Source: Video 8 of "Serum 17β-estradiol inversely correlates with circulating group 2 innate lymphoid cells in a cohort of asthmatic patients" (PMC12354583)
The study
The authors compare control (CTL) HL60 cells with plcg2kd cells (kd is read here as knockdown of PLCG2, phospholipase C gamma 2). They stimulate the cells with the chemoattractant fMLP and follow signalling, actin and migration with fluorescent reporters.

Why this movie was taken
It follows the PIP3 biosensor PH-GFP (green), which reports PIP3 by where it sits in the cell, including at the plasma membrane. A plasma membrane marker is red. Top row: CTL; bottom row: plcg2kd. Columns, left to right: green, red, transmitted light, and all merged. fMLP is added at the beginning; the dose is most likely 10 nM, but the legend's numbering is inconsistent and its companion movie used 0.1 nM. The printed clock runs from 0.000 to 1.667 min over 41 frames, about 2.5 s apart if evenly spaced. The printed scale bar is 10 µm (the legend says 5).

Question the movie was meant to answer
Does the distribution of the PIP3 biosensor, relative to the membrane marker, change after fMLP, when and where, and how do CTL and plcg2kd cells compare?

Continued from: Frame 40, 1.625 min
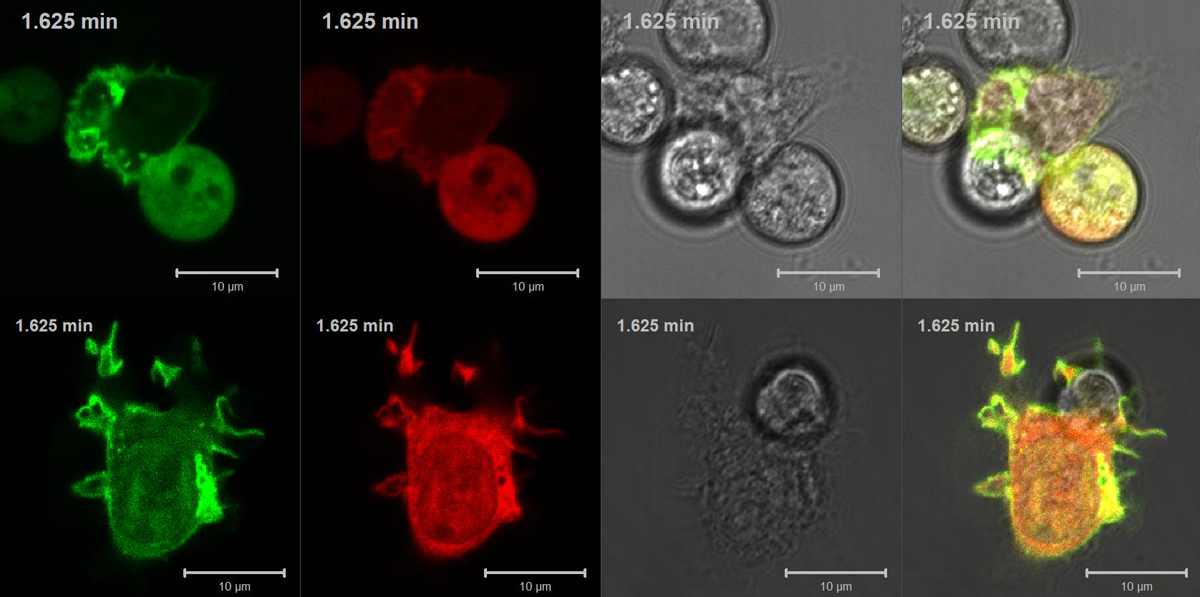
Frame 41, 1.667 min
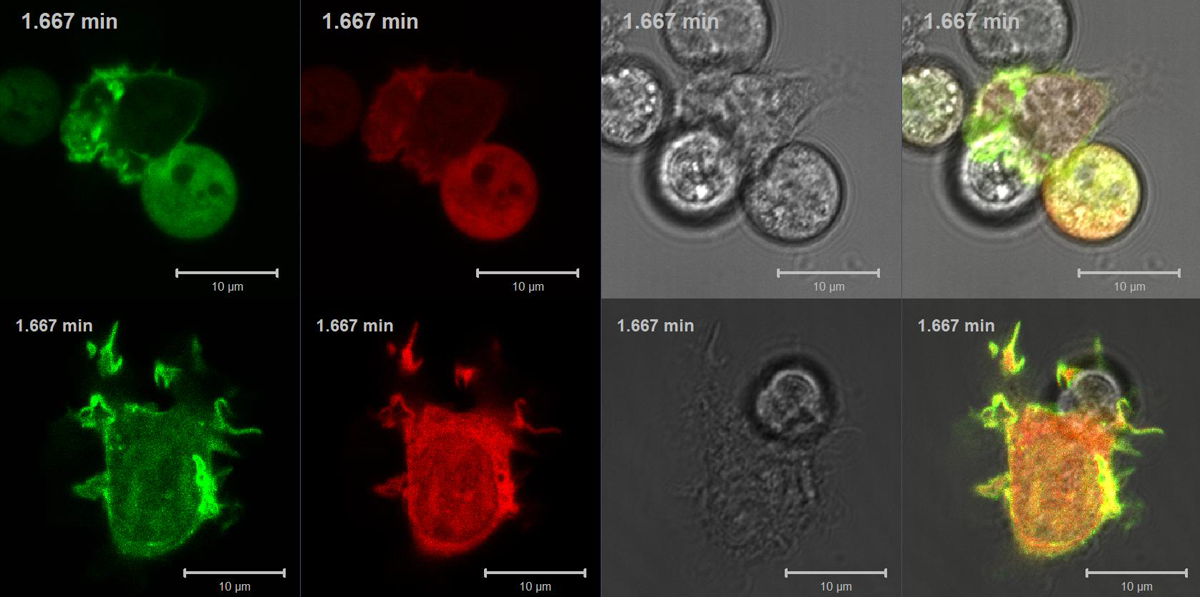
The oval CTL cell ends the movie with its front still the brightest PH-GFP region and its body still depleted of cytosolic sensor. Within 2.5 s the lobe's folds rearrange: its lower half becomes more evenly filled, while its upper middle stays dark and the signal averaged over the lobe does not recover. The front is therefore weaker than at 1.000 min, when its edge carried the most sensor, through falling PIP3, flatter ruffles or a change of plane. The round neighbour shifts slightly but never forms a PIP3 rim.

The plcg2kd cell keeps remodelling: its open flank loop collapses into a filled wedge, the opposite patch narrows around small dark holes, and the detached-looking upper fragment changes shape. PH-GFP and marker share these structures, but the margins still hold about twice the body's sensor relative to marker, which folding alone does not explain.

Overall, the responding CTL cell moves from a uniform PIP3 rim to a biased front that later dims. The plcg2kd cell recruits sensor more slowly and to protrusions on many sides, where it stays. With one informative cell each, a knockdown effect on polarity is suggested, not shown.

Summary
In neutrophils, fMLP receptors activate PI3K through Gβγ and Ras, and the PIP3 it makes helps drive Rac and actin protrusion; PLCγ2 consumes PI3K's substrate, PIP2. PH-GFP leaves the cytosol when membrane PIP3 rises. The oval CTL cell starts with a faint rim and strong cytosolic pool, then forms a continuous PH-GFP rim by 0.167 min; the cytosol halves by 0.417 min and the rim peaks near 0.458 min. Small points sprout from about 0.417 min, an adjoining process probably belonging to the same cell becomes a ruffled lobe, and as the body rim fades PH-GFP becomes strongest at the lobe's edge, peaking near 1.000 min. The front never advances measurably and dims toward 1.667 min while its folds remodel. The plcg2kd cell is already ruffled at 0.000 min. From about 0.125–0.208 min PH-GFP shifts from its body to its margins, so PIP3 probably rises; the shift grows until about 1.000 min and then persists. It keeps extending, curling and withdrawing protrusions on several sides, without settling on one front.

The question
Partly answered. In the responding CTL cell, PH-GFP clearly changes relative to the membrane marker: frames at 0.125–0.458 min show cytosol-to-rim recruitment, and 0.792–1.000 min show bias toward the lobe, whose edge then carries about 1.7 times the sensor per marker of the body rim; this bias weakens later. In plcg2kd, sensor per marker at the margins goes from equal to the body at 0.000 min to about 1.6 times at 0.583 and twice at 1.000 min, on all sides, so folding alone does not explain it. Recruitment begins within a few seconds of each cell's jolt, but the plcg2kd body empties more slowly. Marker saturation before about 0.6 min, prior ruffling, different jolt times and possibly different expression still limit comparison of amount. One informative cell per condition suggests, but cannot establish, a more sustained, less polarised PIP3 response. In a companion actin movie the CTL cell also protrudes on many sides near 1.167 min, so lack of a single front is not unique to knockdown.

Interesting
First, the round CTL cell never forms a PIP3 rim, and a second, dim labelled cell also shows none. Dark, vacuole-like spaces appear in the round cell just after the jolt, fade, and return from about 1.375 min, so they probably reflect the plane rather than a late change. It could lack receptors, be poorly differentiated or be damaged. The non-response is clear, its cause unknown; viability dye, receptor staining and calcium imaging would help.

Second, the CTL process crumples around 0.375–0.417 min while its edges remain PH-GFP-rich, then becomes the front. PIP3 may mark a site for later growth without guaranteeing extension. The later dimming is ambiguous because the cytosolic pool does not refill. I am moderately confident in the order; simultaneous volumetric imaging of PIP3, active Rac and actin, with PI3K inhibition, could test it.

Third, the plcg2kd cell ruffles before fMLP appears to arrive and keeps PIP3 on many sides. In HL60 cells, knockdown of CAPRI, a calcium-dependent Ras inhibitor, raises basal Ras activity and protrusion (PMC9630474), so weaker PLCγ2-driven calcium might act through it; this movie does not report calcium or Ras. A plcg2kd cell in the companion PIP3 movie also starts ruffled with a sensor rim, but the CTL cell there has protrusions too, so confidence is low. Blinded counts of many unstimulated cells, PLCG2 rescue and fluorescent dextran uptake would test it.

